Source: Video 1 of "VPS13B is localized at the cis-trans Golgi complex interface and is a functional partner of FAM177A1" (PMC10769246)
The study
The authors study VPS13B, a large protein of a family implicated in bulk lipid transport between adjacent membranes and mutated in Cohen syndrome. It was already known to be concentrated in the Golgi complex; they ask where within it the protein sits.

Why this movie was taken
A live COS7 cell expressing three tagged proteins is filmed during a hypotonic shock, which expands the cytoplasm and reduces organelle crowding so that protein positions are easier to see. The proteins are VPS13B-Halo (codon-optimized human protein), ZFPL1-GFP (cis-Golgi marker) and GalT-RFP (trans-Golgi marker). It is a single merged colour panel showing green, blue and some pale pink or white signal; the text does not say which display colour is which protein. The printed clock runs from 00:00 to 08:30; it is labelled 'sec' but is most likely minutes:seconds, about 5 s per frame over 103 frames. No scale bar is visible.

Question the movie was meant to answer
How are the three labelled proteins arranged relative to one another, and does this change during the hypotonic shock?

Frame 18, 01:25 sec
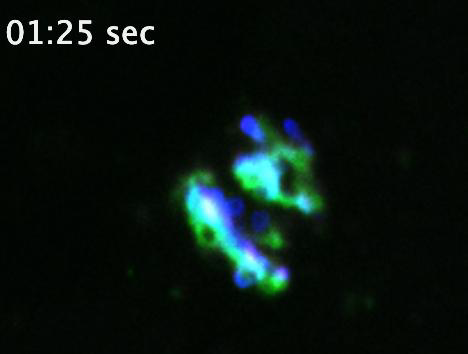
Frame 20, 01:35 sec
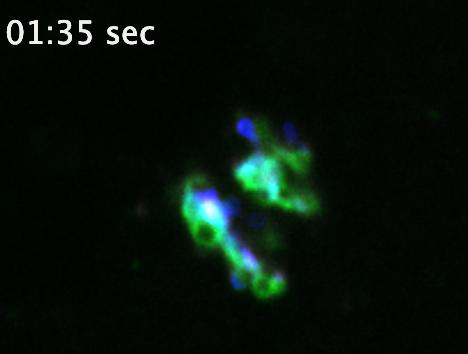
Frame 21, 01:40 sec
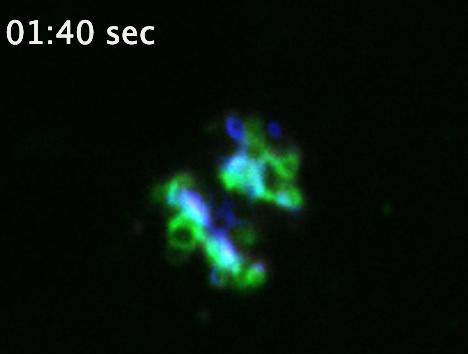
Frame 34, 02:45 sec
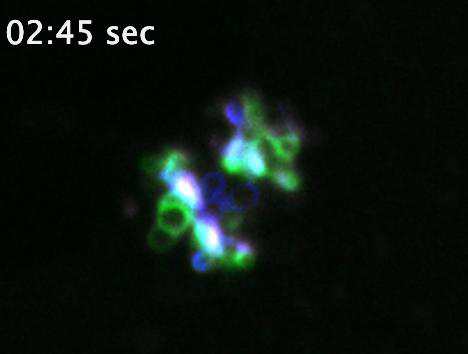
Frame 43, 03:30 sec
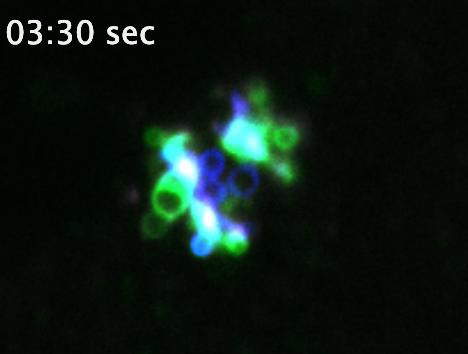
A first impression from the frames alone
The third protein stays in packed zones between two membrane sets that balloon on opposite sides. Frames: from 01:25 one flank protein outlines vacuoles on the outer side of the band and another outlines vacuoles in the gap. The third signal stays strongest in the packed segments where the two meet, and it is not clear on either vacuole type. Established: ZFPL1 and GalT mark cis and trans membranes, and VPS13-family proteins are thought to act between apposed membranes. Inference: the third protein is VPS13B, sitting at a cis-trans interface. It either resists the separation or gathers where other tethers hold. The missing channel key limits the assignment.

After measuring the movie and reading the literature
VPS13B stays between two swollen Golgi membrane sets
In the one cell filmed, dilute medium turns the Golgi into two neighbouring kinds of bubble while the lipid-transport protein VPS13B stays bright in a few spots where they meet, as the authors themselves report from this same cell.

Two tests the claim needs cannot be run here: bead registration of unclipped raw channels, and the same shock in more cells. A third came out against the broad form of the claim. In unclipped pixels carrying both Golgi markers, the third label is no brighter than the sum of what each marker's own membrane carries: 0.90 before the shock, 0.96 after, above 1.2 in 0 of 86 frames. Being in cis-trans overlap is therefore not enough to show selective enrichment, and I withdraw any claim of a preference before the shock.

The narrower observation holds in 1 of 1 cell. Between 01:20 and 01:25 the compact Golgi turns into vacuoles, ZFPL1-positive ones mostly on the outer flank of the lower band and GalT-positive ones mostly in the gap. Red stays in two elongated foci and a weaker third between them, tracked from frame 21 to 103. A profile at frame 90 gives 16-34 over the cis vacuole, 198 at the peak and 16-36 over the trans vacuole. From 03:30 the two main foci average 228 and 221, the third 133, and other bright double-positive membrane 91. They exceed that membrane in 86, 84 and 71 of 86 frames. The main foci lie on clipped markers and were chosen for being bright. The only unclipped focus, the third, is 1.5-2.1 times the additive expectation in frames 21-26 but 1.1-1.3 in frames 32-33. The brightening at frame 27 is technical. The upper band is diffuse, and a GalT ring lies inside the outer doublet.

Fig. 1G is this same cell and supplies the key: green ZFPL1, magenta VPS13B, blue GalT; its single-channel panel shows the same foci. The text states that VPS13B selectively localizes at the interface of the two vacuole sets and suggests a tether. Fig. 2E shows another example. Supplementary Figs S1 and S2 do not show the experiment.

Location is supported for the foci. Contact, tethering and lipid transport are untested in this movie. Of the reader's two mechanisms, resisting separation as a required tether is contradicted by the published knockout, whose vacuole sets stay apposed; gathering at contacts held by others, or redundant tethering, remains open. The finding is the paper's own headline result, read correctly from one movie. Nothing new in biology is left; what I add is that the evidence here rests on a few foci, not on all overlap.

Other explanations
1) Thick or densely packed membrane: foci bright only because more membrane is stacked there. For: additive red in unclipped double-positive pixels, clipped markers in foci 1 and 2. Against: equally clipped-looking double-positive membrane elsewhere is 91 versus 221-228; unclipped focus 3 is 1.5-2.1x the sum in frames 21-26, though only 1.1-1.3x in frames 32-33. Probability about 0.12.
2) Bleed-through or colour compression. For: a faint red rim copies the green vacuole; the red/green and red/blue ratios of single-marker pixels are similar (about 0.16 each in many frames). Against: strong green rims carry little red; Fig. 1G single channel shows the same foci. Explains the weak rim red, not the foci: about 0.03.
3) Channel offset. For: green-red cross-correlation offset 3-5 px. Against: red shifted 4-5 px still about twice as high on double-positive as single-positive pixels, but that test concerns generic overlap, which is additive anyway, so it is weak. About 0.03; beads needed.
4) Recruitment during shock. The red rise at frame 27 is shared by all channels and background; not supported, about 0.05.
5) Required tether. Against: published knockout. About 0.03.

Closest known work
Nearest: PMC10769246 (source, passages and figures opened): same cell, same claim; nothing new in biology remains, only pixel checks and caveats. PMC11451052 (JCB 2024 version, passages opened): same movie as its Video 2; adds HeLa with ManII, Bet1 and GalT; 'bulk of VPS13B' at the interface; knockout vacuole sets remain apposed, ruling out a requirement for tethering. PMC6733880 (passages opened): hypotonic swelling to resolve protein locations, including GalT-RFP Golgi; no VPS13B. King 2020 and Guillen-Samander 2021 not opened, known only as cited by the source.

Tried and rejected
Pre-existing preference before the shock, suggested by a check: withdrawn, because the additivity test gives 0.90. Selective enrichment across all double-positive pixels: not found (0 of 86 frames above 1.2). Recruitment at frame 27: rejected as a technical step. First focus-2 track: wrong object, redone. Strictly opposite-sided ballooning: weakened by a blue ring in the outer doublet. Cross-correlation as registration: set aside, as the labels differ in distribution. First script failed on an import.

